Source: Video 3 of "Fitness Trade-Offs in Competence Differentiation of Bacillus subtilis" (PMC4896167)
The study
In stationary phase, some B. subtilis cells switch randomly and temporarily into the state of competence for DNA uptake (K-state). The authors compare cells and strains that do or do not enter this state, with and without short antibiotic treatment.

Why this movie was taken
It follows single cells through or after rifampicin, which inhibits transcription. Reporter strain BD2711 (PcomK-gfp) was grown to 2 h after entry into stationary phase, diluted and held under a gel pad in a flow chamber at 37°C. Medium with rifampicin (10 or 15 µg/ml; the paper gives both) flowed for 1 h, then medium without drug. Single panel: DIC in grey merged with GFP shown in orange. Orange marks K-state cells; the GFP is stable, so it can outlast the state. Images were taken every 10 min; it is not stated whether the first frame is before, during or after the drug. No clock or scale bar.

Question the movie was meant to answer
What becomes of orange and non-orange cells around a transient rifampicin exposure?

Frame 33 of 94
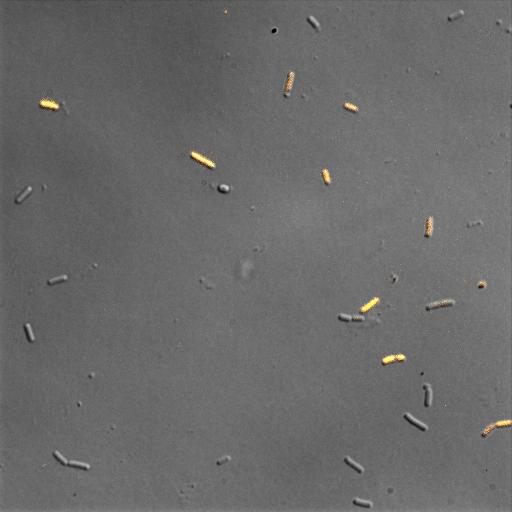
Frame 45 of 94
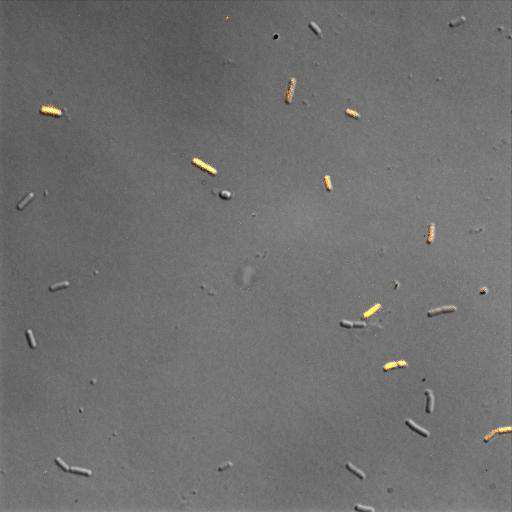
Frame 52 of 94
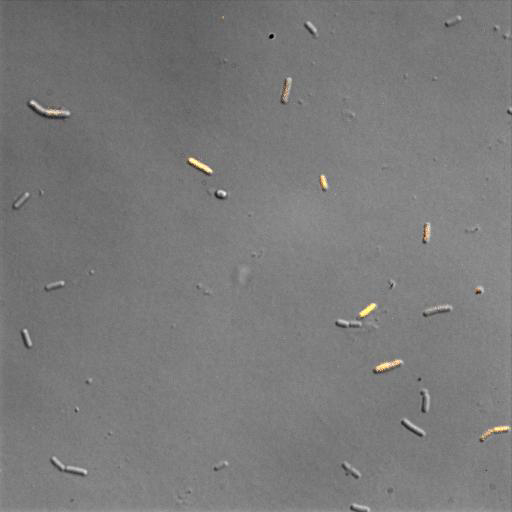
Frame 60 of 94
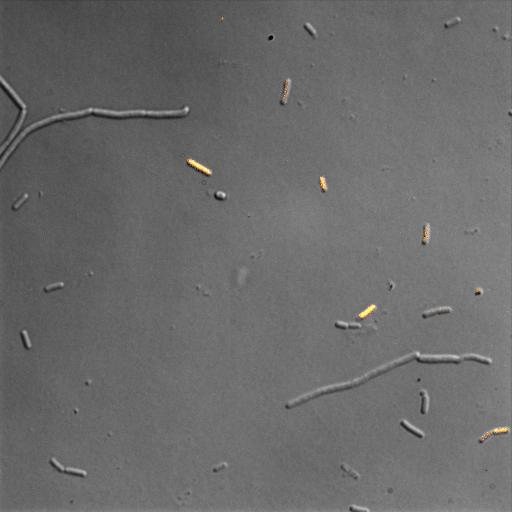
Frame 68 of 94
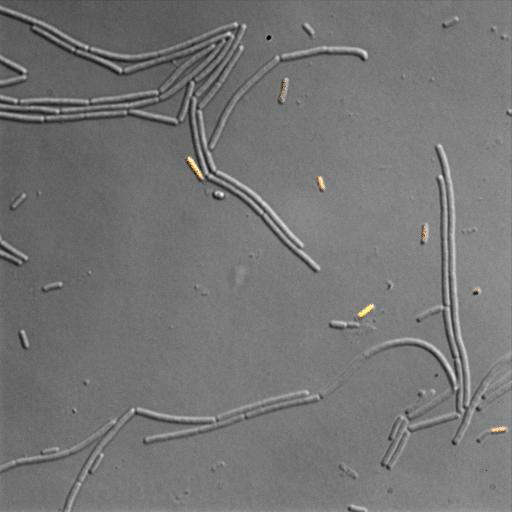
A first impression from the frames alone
Several independent cells change state within about two hours after a long quiet period, as if conditions changed for the whole field. Seen in frames: from about frame 33 to 45 almost nothing changes. Then the notch closes in one K-state rod (46-48), another K-state rod elongates (by 51), the notched rod elongates (52-54), a third K-state rod loses body and signal (51-52), and by 60 a non-expressing rod is ghostlike. The grey background also brightens over about 48-56 and darkens again by 59-62. Inference: independent single-cell lags after an 8 h arrest need not fall 20-30 min apart, nor coincide with lysis elsewhere. A shared trigger, such as a medium switch, restored flow, drug clearance from the gel pad or an osmotic change, would explain growth in fit cells and rupture in damaged ones. If so, the apparent 8 h lag is partly environmental, and the K-state advantage would be a faster response to that trigger. The counts are small, so coincidence remains possible.

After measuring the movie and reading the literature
Clustered cell wake-up after drug: probably coincidence
In one field of bacteria recovering from an antibiotic, two cells began growing and two others burst within about half an hour after some eight quiet hours, but bursts also happened earlier and later and another cell woke nearly three hours later, so one sudden trigger for the whole field is not needed.

The deciding tests, namely other rifampicin fields, a pump log or a tracer, cannot be run on these files. What follows is a judgement from one field with three confirmed founders.

Bacteria given rifampicin and then fresh medium can sit still for hours. After about eight hours, four events come close together. Two of roughly ten K-state cells start to elongate and dilute their GFP, at fitted frames 50.2 and 52.5. One small K-state cell loses its body between 51 and 52, and one grey cell lyses over 52-54, earlier than the first reader said. A notch in one of the growers, which had deepened slowly, is gone at frame 46. The preceding 20 frames hold no lysis or onset.

Three counts weaken a shared trigger. Of ten losses of cell body in frames 1-64, only two lie in frames 45-60, as the average rate predicts; six are measured and four judged by eye. A third founder, half of a grey pair, starts at about 67-68, some 2.5-3 h later. And 13 of 13 stationary objects keep their size across the brightening, which speaks against an osmotic step but not against a chemical or temperature change.

Some measurements go the other way. Two of five later lyses in frames 50-53 has p=0.03, and four of seven events within 2.2 frames p=0.009, rising to 0.057 when early events are included; all were chosen after seeing the cluster. A sideways image drift begins near frame 49, and the background peaks at 54. Yet the background had risen since frame 15, steps at other times and swings in both other movies, and vertical drift runs throughout. The brightening also makes the orange overlay dip in a cell that does not change.

After erythromycin, about six of eight tracked cells start within about 80 min (approximate). Similar lags after a common treatment are therefore not peculiar to this movie.

The source paper prints the delay. Fig 6A shows the formerly notched cell growing from 500-530 min and marks the grey pair as a later founder; Figs 6C, 6D and S3c show delays of about 6-11 h in washed batch culture, though bulk OD is only an indirect guide to single cells. Synchrony is not discussed. The nearest outside work describes drug-dependent resuscitation with healthy and failed cells.

Conclusion: the timings are mostly right. A sudden field-wide trigger is not supported (about 14%), gradual drug loss is possible (about 12%), and separate recoveries with similar lags are most likely (about 70%). The cause of the eight-hour lag is untested.

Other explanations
1) Sudden field-wide change in medium, flow, temperature or osmolarity, about 14%. For: 4 events in about 25 min, after a quiet stretch; background rise 49-54; sideways drift from about 49. Against: no size step in 13 of 13 stationary objects; the notch closed 4-6 frames before the rest; background also steps at 33, 66 and 84-85; most K-state cells do not respond; methods state continuous drug-free medium. The size test speaks against an osmotic step only; a chemical or temperature change is untested.
2) Gradual loss of residual rifampicin from gel or PDMS to a threshold, about 12%. For: would give similar lags; PDMS absorbs some small molecules (search abstracts only; rifampicin not checked). Against: long delay also in washed batch culture; does not explain lysis; third founder 2.5-3 h later.
3) Signal from the first grower, about 2%. For: leader-cell effect in P. fluorescens. Against: the second onset is only about 20 min later and most cells never respond.
4) Display artefact as the whole story, about 1%: cell bodies in DIC change, so it cannot be. The grey-level rise itself is probably optical or display related (additive, contrast kept), cause unknown. 
Remaining 1%: other.

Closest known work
Nearest: PMC4896167 (source, opened): same field, same 8 h delay, one of the two K-state onsets and the late grey founder. Left as new: only the timing coincidence of 4 events, for which no cause is shown. PMC10090945 (opened at passages): E. coli and Salmonella resuscitation after ampicillin depends on drug dose and efflux, with healthy, damaged and failed cells and sudden DIC loss; same mix of regrowth and lysis, different drug and species, no field-wide trigger. PMC10117806 (opened at passages): leader cell ends lag for a P. fluorescens droplet; linked lags, but no antibiotic. PMC4474612 (opened at passages): K-state cells delay elongation over 90 min after dilution; far shorter than here. Not opened (search results only): PMC9148048, PMC5240851 (PDMS absorption); PMC13155453 (lag after relief of inhibition).

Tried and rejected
Osmotic step: no size change in 13 of 13 stationary objects; the contrast measure does detect the visible lyses. Lamp gain: contrast stays while grey rises, so the shift is additive. Excess lysis in 45-60: 2 of 10, none; but 2 of 5 in the narrower 50-53 gives p=0.03. Independent cell movement: static objects move together, so the drift is a rigid image shift. Repeated frames: no identical neighbours. Not run, and no calls left: formal test of background against event times in the other movies; K-state versus non-K lag comparison (too few founders). Not possible from the files: pump log, other rifampicin fields, tracer dye.

